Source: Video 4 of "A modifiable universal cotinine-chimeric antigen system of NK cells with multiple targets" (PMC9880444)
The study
The authors gave the human NK line NK92 a chimeric antigen receptor that binds cotinine (α-Cot-NK92 cells). Cotinine-tagged binders ("conjugators") against HER2 (α-HER2-Cot) or EGFR (ZEGFR-Cot) are meant to link these cells to tumour cells. AU565 human breast cancer cells carry both HER2 and EGFR.

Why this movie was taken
To follow contacts between single NK and AU565 cells, co-cultured with or without a conjugator on anti-CD44-coated glass. Which condition this clip shows is not stated. Single panel, fluorescence apparently over a transmitted-light image. LysoSensor Green (acidic, lysosome-like granules) labels NK cells; CellTrace Far Red (apparently shown blue) labels AU565; propidium iodide in the medium (apparently red) enters cells whose membrane is no longer intact. 73 frames; interval and scale not given. Co-cultures in the study were scored at 2, 4 and 6 h.

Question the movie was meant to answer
What happens to the NK cell, its granules and the AU565 cells during contact, and when?

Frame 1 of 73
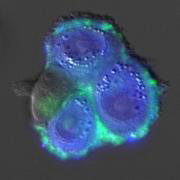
An NK92 cell has already docked onto a small island of three AU565 cells, wedged in the cleft between two of them. It lacks CellTrace, and its LysoSensor-positive acidic compartment sits in one patch on the side near the lower tumour cell, while a thin process, perhaps a uropod, points away from the island. That position could mean granules are already gathering toward a contact, but one frame cannot separate this from chance.

In NK cells generally, activating receptors trigger actin-rich adhesion, then lytic granules converge on the centrosome, move to the synapse and release perforin and granzymes. Here a cotinine-tagged conjugator, if present, would bridge the CAR to HER2 or EGFR. The movie tests whether contact leads to granule delivery and loss of tumour membrane integrity, reported by propidium iodide entry.

All three AU565 cells appear intact: they retain CellTrace, their nuclei and nucleoli are distinct, and no strong propidium iodide signal fills them; the faint purplish nuclear tint is not convincing entry. Refractile vesicles around their nuclei are probably lipid droplets. Strong green signal also lines the tumour cells' margins and junctions, so green alone does not identify NK granules; its source, whether dye uptake or another label, is unclear.

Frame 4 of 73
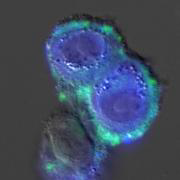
The NK cell has committed to the lower AU565 cell, driving its granule-bearing side into it and then moving over or under it. The LysoSensor patch first tightens into a bright cluster at the advancing contact, while the tumour cell's CellTrace-labelled body is indented to a crescent. This strengthens the earlier hint that acidic granules were polarising toward this target, although a migrating cell pushing its contents forward could look similar.

The patch then becomes diffuse and faint as the NK cell overlaps the target. Granule release is possible, but spreading or movement out of focus would also dim it. The target's nucleus and vesicle ring are no longer clear, and its CellTrace is confined to the edges around the NK cell, so it is probably displaced or covered.

The pair then shifts away from the island, leaving thin strands and a green-positive remnant, suggesting that tumour junctions or adhesions have pulled apart. No clear propidium iodide entry is visible, so killing is not shown; the other two AU565 cells remain intact.

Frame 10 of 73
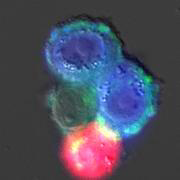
The lower AU565 cell has now lost membrane integrity, making it the likely first kill. Propidium iodide appears as a weak central glow, probably over the nucleus, brightens slightly, then abruptly floods the rounded cell. This suggests a limited leak followed by gross permeabilisation, with dye binding DNA and RNA, although the cell's return toward focus may exaggerate the jump. Perforin and granzyme delivery fits the preceding contact, but release was not seen directly and the conjugator condition is unknown.

The NK cell had already backed into the cleft before dye entry became visible, so any lethal hit probably came earlier, though its rear still borders the dying cell. Its LysoSensor patch has reappeared, now facing the right-hand AU565 cell, so the earlier dimming was not complete granule loss. This suggests repolarisation toward a second target. Both remaining AU565 cells retain CellTrace and exclude propidium iodide.

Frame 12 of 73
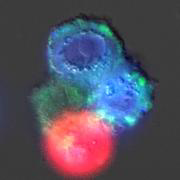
The second AU565 cell, the one the NK granules faced, abruptly contracts. It keeps its rounded shape at first, then draws in its margin, its CellTrace looks more concentrated, and its nuclear outline blurs. It still excludes propidium iodide, so its membrane is holding. Sublethal perforin injury or granzyme-driven apoptotic shrinkage could do this, but so could loss of tension as its dead neighbour detaches or rounds up.

The dead cell swells into a smoother sphere, as expected when a leaky membrane no longer controls water and ions, though glow from out-of-focus dye may enlarge it.

The NK cell does not hold a tight granule cluster at the second target. LysoSensor signal appears briefly at its far edge, then spreads through a broader, irregular cell body with only a diffuse patch inward. This weakens the idea of stable repolarisation; the NK cell is probably remodelling or crawling while still in contact. The upper AU565 cell keeps its clear nucleus and vesicle ring, so the change is local.

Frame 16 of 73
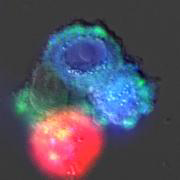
The NK cell disengages from the second AU565 cell rather than pressing an attack. It rounds up and then stretches along the flank of the upper AU565 cell, opening a gap on the side facing the second one. Its LysoSensor signal first thins out, then gathers in a patch at the outer edge, away from all three tumour cells. In crawling lymphocytes, granules often trail in the uropod, so this probably reflects migration or loss of synaptic polarity, although the patch could belong to another cell at that edge.

The second AU565 cell stays contracted. Its nuclear outline is lost, refractile vesicles crowd over its centre, and small pale lobes resembling blebs bulge from its margin beside the dead cell. Cortical contraction with blebbing fits better than simple slackening, yet it still excludes propidium iodide, so sublethal injury or early apoptosis is possible.

The dead cell keeps swelling until frame 15, reaching about a quarter wider than when it flooded, as expected if water follows ions through its open membrane, though out-of-focus glow may add to this. It then draws away from its neighbour and becomes less spherical, probably because its adhesions are failing. The upper AU565 cell remains intact despite the broader NK contact.

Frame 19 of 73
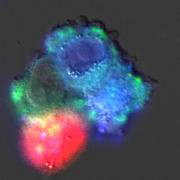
The upper AU565 cell, undisturbed until now, abruptly contracts along its contact with the NK cell. It holds its shape at first, then draws in its flank and outer margin in one step, leaving a lobed edge from which small round blebs bulge. Its nucleus becomes more angular, but the nucleolus stays visible and propidium iodide stays out. Sudden actomyosin contraction squeezing cytoplasm through a weakened cortex, perhaps after sublethal perforin injury and calcium entry, would fit; NK pushing could add to the indentation but does not readily explain blebs on the far side.

The second AU565 cell now extends larger, CellTrace-filled lobes from its lower margin, so its blebbing is progressing. This favours active cortical contraction, possibly early apoptosis, over simple loss of tension, though its membrane still holds.

The NK cell bulges into the space beside the upper cell, yet its LysoSensor patch becomes brighter and more compact at the edge away from it. Visible granules are therefore not polarised toward this contact. The dead cell shrinks and draws further away, probably losing cytoplasm and adhesion.

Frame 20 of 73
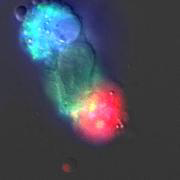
The island loses its grip on the substrate or on itself and swings round as a group in one step, ending as a chain: one living AU565 cell, the NK cell, then the dead cell. The dead cell's internal spots broadly keep their arrangement while turning, so it was probably rotated rather than remodelled. A small propidium iodide-positive fragment lies free nearby, perhaps shed by the dead cell. Contraction of the living cells may have broken the last adhesions, although a longer gap between frames could also explain the jump.

The living AU565 cell, probably the upper one, is now rounded. It carries a large smooth bulge next to the NK cell, filled with CellTrace but with much less signal in the LysoSensor channel than the rest of the cell. Cytosol pushed into a bleb that excludes organelles would look like this, though a displaced nucleus could too. Propidium iodide stays out. The second AU565 cell is no longer distinct. A CellTrace haze beside the chain suggests it lies out of focus, so its fate is unknown.

The NK cell bridges both neighbours, tapering against the dead one. Its compact LysoSensor patch is gone and the signal is diffuse, so no granule polarisation toward the living cell is evident.

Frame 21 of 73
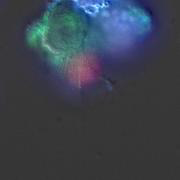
The cluster has rolled or lifted again, this time tilting through the focal plane, so it behaves as a loosely anchored clump whose cells still hold together. The jump is too large to trace every cell with confidence. The dead cell, still beside the NK cell, has become a smaller, dim propidium iodide glow without internal detail; defocus explains this better than sudden loss of nucleic acid, and membrane resealing is unlikely.

Two CellTrace-positive regions now border the NK cell, one blurred and one sharply textured, supporting the idea that the second AU565 cell was only out of view. Neither shows clear propidium iodide entry, though blur and a purplish tint would hide a weak leak.

The NK cell has gone from tapered to round, probably having lost traction on the dead cell. Its LysoSensor signal is brightest in an outer lobe, away from the tumour cells, with a fainter patch inside. That lobe may be a uropod or a second NK cell; either way, granules are not visibly focused on a target.

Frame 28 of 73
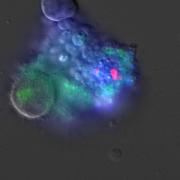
The surviving AU565 cells now look badly injured, but they have not lysed as the first one did. Their clump is crowded with vesicles and rounded lobes, and one smooth, nearly organelle-free bleb stands out as a sharply outlined sphere. Ballooning like this suggests that membrane has separated from the actin cortex. The bleb's CellTrace signal falls by about two thirds between frames 25 and 29's approach, mostly by frame 28, while the CellTrace-rich core of the far cell gets no dimmer. Dilution by swelling or leakage of labelled cytosol would fit, although moving clear of underlying cytoplasm could contribute. In MCF7 breast cancer cells attacked by NK cells, large blebs precede membrane leakage and necrotic death [PMC8323222].

Small, intense propidium iodide spots appear from frame 26 in the far side of the clump as it comes into focus, then one looks larger. They do not fill a cell, so they could be exposed nucleic acid in apoptotic fragments, or remnants of the dead cell stuck there; their onset is uncertain. The first dead cell itself vanished in one step, leaving threads beneath the NK cell, so it probably detached or left focus.

The NK cell stays round and intact. Its bright outer lobe disappears and LysoSensor signal gathers inside, first centrally, then away from the tumour clump. No fresh granule polarisation accompanies this damage, which favours delayed effects of earlier contact. A LysoSensor-channel-positive band between them may be another NK cell or tumour margin.

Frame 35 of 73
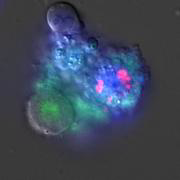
A cell in the far half of the AU565 clump is probably reaching late apoptosis, its nucleic acid becoming accessible in separate pieces rather than all at once. The two propidium iodide foci beside its CellTrace-rich core persist and enlarge step by step. One becomes elongated and the other lobed, with a small third spot now near the margin. This slow gain weakens the idea of inert remnants from the first dead cell and suggests leaky, condensed nuclear fragments, although focus drift could add to it. Two rounder spots at the clump's edge brighten and then disappear, perhaps apoptotic bodies that detached or left focus.

The large smooth bleb still excludes propidium iodide, and the vesicles near its base pack more tightly as a smaller bleb appears beside them. Membrane failure is therefore still patchy.

The NK cell remains round and intact. Its LysoSensor signal moves from the outer side toward the centre and broadens, undoing the outward bias without forming a cluster at the tumour contact. This damage still looks like delayed injury, not a visible new hit.

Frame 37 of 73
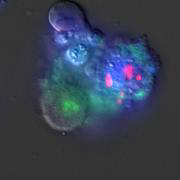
The dying cell in the far half of the AU565 clump is still coming apart piece by piece. Its lobed propidium iodide focus resolves into a larger body and a separate round one, while the elongated focus persists and two faint spots sit near the margin. Discrete bodies with no cell-wide flood fit condensed chromatin breaking up in late apoptosis, though a slight turn of the clump could also separate overlapping pieces.

The other half is reshaping and starting to leak. Two vesicle clusters give way to one sharply rounded, vesicle-packed lobe, perhaps a forming apoptotic body. A faint propidium iodide trace appears at the base of the large bleb, where none was visible before. It probably marks the first accessible nucleic acid in this cell, whose membrane is failing without a flood.

The NK cell's LysoSensor signal first spreads, then tightens into a compact patch slightly toward the clump as the cell nudges closer and its inner margin blurs against the LysoSensor-channel-positive band. This is the first inward bias since the clump rounded up, and might be early repolarisation, but cell rolling could do the same. The nuclear fragmentation was already under way, so this shift did not start it.

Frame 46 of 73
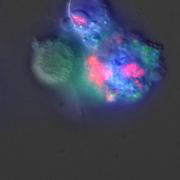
Membrane failure now spreads through the rest of the AU565 clump. Propidium iodide at the base of the large bleb becomes a clear streak that brightens slowly, probably marking a condensed nucleus in the second dying tumour cell. The vesicle-packed lobe appears to merge back into this cell, so it was probably not a detached apoptotic body.

Faster change occurs in the LysoSensor-channel-positive band facing the NK cell: separate propidium iodide bodies appear from about frame 40, brighten and merge into a thick bar, while older foci in the far cell enlarge. The band holds little CellTrace, so the bar could be tumour nuclear fragments or the nucleus of another, dying NK cell.

The NK cell's compact LysoSensor patch persists for a frame or two, with a small bright spot at its lower margin near the band at frame 38, then is lost by frame 40, just as these bodies multiply. Granule release is possible, but the cell was also moving, so defocus or rolling is equally plausible. Between frames 41 and 42 the NK cell slides about half its diameter along the clump and the bleb-bearing cell swings with it, while the far cell stays put. The inward bias therefore did not become a stable synapse, and the NK cell still excludes dye.

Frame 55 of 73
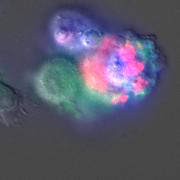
The far AU565 cell moves from patchy to widespread nuclear breakdown. Its main propidium iodide focus is joined by several lobes, mostly early in the interval, which then enlarge around the CellTrace-rich core. Condensed chromatin fragments leaking at different times, in late apoptosis with secondary necrosis, would fit. The dye-positive bar facing the NK cell rounds into one broad body within the CellTrace-poor, green-positive band, slightly favouring a swelling nucleus in a separate dying cell, possibly another NK cell.

The bleb-bearing AU565 cell compacts into an oval. Its propidium iodide streak becomes a paler, round, ring-like body, while a vacuole-like sphere sharpens at its base. Dye entry has therefore not progressed to a flood; rotation or nuclear swelling could explain the paling.

The NK cell settles closer, excludes dye, and keeps its LysoSensor signal diffuse. Green spots appear briefly on its lower margin, then spread into a lobe, without forming a stable synaptic cluster. A CellTrace-poor cell with fine processes, perhaps another NK cell, arrives nearby too late to have caused this damage.

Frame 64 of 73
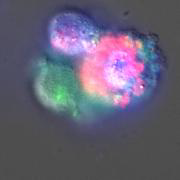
Membrane failure in the far AU565 cell has become nearly complete. Propidium iodide fills the gap between its lobes and the body facing the NK cell, mostly in the second half of the interval, forming a thick crescent and tinting the CellTrace-rich core. Nucleic acid spreading from disintegrating chromatin, or dye reaching more RNA, would fit secondary necrosis. This continuity weakens my earlier leaning toward a separate dying cell, although overlap could join two cells' signals.

The bleb-bearing AU565 cell changes late and quickly. Its vacuole-like sphere loses its outline, the cell rounds, and its ring-like dye body gives way to scattered spots over a broader tint. Nuclear breakup with increasing leakage is likely, but rolling could expose different material.

The NK cell still excludes dye. Its LysoSensor signal gathers weakly inward, broadens, then becomes a bright patch near its lower side at frame 62, fades and returns at frame 64 as its outline turns angular. That could be granules clustering around the centrosome, though the flicker suggests focus plays a part, and no docking at a tumour contact is clear. The nearby process-bearing cell, seen whole at frame 56, lacks CellTrace and carries one LysoSensor patch at the end opposite its fine processes, which identifies it as probably a crawling NK cell with trailing granules. It leaves at once, making it an unlikely contributor.

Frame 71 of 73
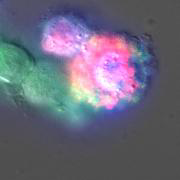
The NK cell gains a partner only after both AU565 cells are failing. A green-positive, CellTrace-poor cell, probably another NK cell, appears late and then abuts its outer side, away from the tumour clump, so it cannot have caused this damage.

The resident NK cell keeps its LysoSensor patch compact and roughly central until then, with no advance toward a target. As the newcomer makes contact, it looks drawn out and blurred, and the patch is lost in one step. Squeezing or rolling out of focus is likelier than granule release, and propidium iodide still stays out.

The bleb-bearing AU565 cell's scattered dye spots merge into a broader mass on its lower side, which then spreads, supporting progressive leakage. A rounded outline briefly returns inside it, so its vacuole-like sphere had probably turned away earlier rather than collapsed.

The far AU565 cell is saturated with dye and changes little; green signal grows along its lower margin, perhaps overlap with NK membrane or dye uptake by the corpse.

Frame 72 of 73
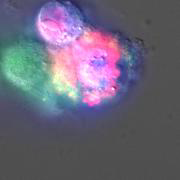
The bleb-bearing AU565 cell pivots on its attachment to the far corpse and comes back into view as a smooth, taut-looking sphere. It is no larger than over the preceding frames, so the sharper rim probably reflects its new orientation and focus, not fresh swelling; a leaky membrane without cortical support would still explain the rounded form. Propidium iodide stays strongest along the side near the NK cell, with a separate fainter patch, while CellTrace-rich, vesicle-packed cytoplasm keeps to the opposite side. Nuclear material therefore still seems confined, not dispersed through the whole cell.

The far AU565 corpse keeps its dye lobes and central gaps in the same arrangement while the clump moves further toward the NK side, continuing a shift that began as the newcomer touched. It is carried passively; pulling by the NK cells or fluid flow could both do this.

The two NK-like outlines are replaced by one broad, rounded cell body, probably through overlap or one moving out of view. Its LysoSensor signal is diffuse and strongest away from the tumour clump, so the newcomer's contact has not brought visible granule polarisation toward the corpses. No propidium iodide clearly enters it.

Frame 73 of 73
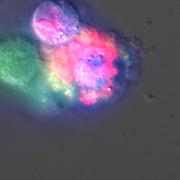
The dying AU565 cells have reached a near-steady state, and the NK cell stays beside them without losing its own membrane integrity. NK cell and clump drift together by almost the same small distance, so no real separation is evident, although the NK cell's inner margin looks sharper. A tapered lower margin still reaches toward the corpses, suggesting that adhesion remains. LysoSensor signal stays diffuse, brightest along the outer and lower sides, so no granule polarisation toward the dead cells is visible.

The bleb-bearing AU565 cell remains a smooth sphere with the same dye-positive and CellTrace-rich halves, and its nuclear material still looks confined. The far corpse moves passively with its lobes unchanged.

The movie therefore ends with an early rupture followed by two slower deaths beside a surviving NK cell. Early contact fits delayed killing, but granule release was not seen, and without the condition this cannot be credited to a conjugator.

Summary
NK cells kill by docking onto a target, polarising acidic lytic granules and releasing perforin and granzymes. In this study, a conjugator would add recognition by bridging the CAR to HER2 or EGFR. Here an NK cell is already wedged among three intact AU565 cells at frame 1. Its LysoSensor patch presses into the lower cell at frames 2-3; propidium iodide enters that cell faintly at frame 8 and floods it at frame 10. The patch faces the second AU565 cell at about frames 6-10, and that cell contracts in one step at frame 12. The third contracts and blebs at frame 19; both still exclude dye. The island then detaches and rolls (frames 20-21), so later identities are uncertain. A large bleb loses most of its CellTrace at about frames 25-28, small dye-positive foci appear at frame 26, and the foci enlarge and multiply in one cell by frame 55. The bleb-bearing cell leaks more slowly from about frame 36. By frame 73 both tumour remnants are dye-positive, and the NK cell shows no clear dye entry. The interval is not given; if the clip spans the study's 6 h, it would be about 5 min per frame, which is a guess.

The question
The movie answers this partly. It clearly shows that AU565 cells lose membrane integrity after NK contact: one abruptly (frames 8-10), and the others progressively (frames 26-73). The NK cell apparently survives, although overlap and an NK-like newcomer in frames 71-72 make its identity at the end less certain. Granule behaviour is less clear. The LysoSensor patch faces the first target before its death and the second shortly before its contraction, but not the third, and release is never seen. In another study granules moved to the NK front and dispersed before granzyme B activity rose in the target [PMC5216932], so the dimming at frames 3-4 could be dispersal, or defocus. In one sister clip NK cells touch an AU565 cell repeatedly without contraction or dye entry, so contact alone is not always lethal; in two others AU565 cells contract, bleb and then leak. Their conditions are not stated either, so the conjugator's role cannot be judged.

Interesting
1. The AU565 cells die in two ways: cell-wide dye flooding (frames 10-16) and piecemeal nuclear labelling (frames 26-55), the latter resembling the deaths in two sister clips. This could mean perforin lysis versus granzyme-driven apoptosis with secondary necrosis; granzyme-induced necroptosis with large blebs, described in MCF7 cells [PMC8323222], is another possibility. I am fairly sure of the difference, less of the cause. Granzyme B and caspase-3 reporters, RIP1 or MLKL inhibition and perforin-deficient NK cells would test it.

2. Contraction and blebbing come well before clear dye entry, in one AU565 cell after another (frames 12-19). Sublethal perforin injury with calcium entry could cause it, but so could tension lost when a neighbour dies. In a sister clip two AU565 cells that do not touch each other contract in turn after NK contact, which favours an NK-delivered signal. I am confident of the contraction, unsure of the trigger. Calcium imaging, ROCK inhibition and laser killing of one cell without NK cells would separate these.

3. Signal in the LysoSensor channel lines the tumour margins from frame 1 and could be mistaken for granules. In one sister clip it rises steadily in AU565 cells, starting before any visible NK contact and including a cell with none at that stage. This points to dye reaching tumour cells through the medium, though spectral overlap or a labelled surface binder is not excluded. I am sure it is there, fairly sure it is not all NK granules. Single-stained AU565 controls and a separate granule marker in NK cells would resolve it.

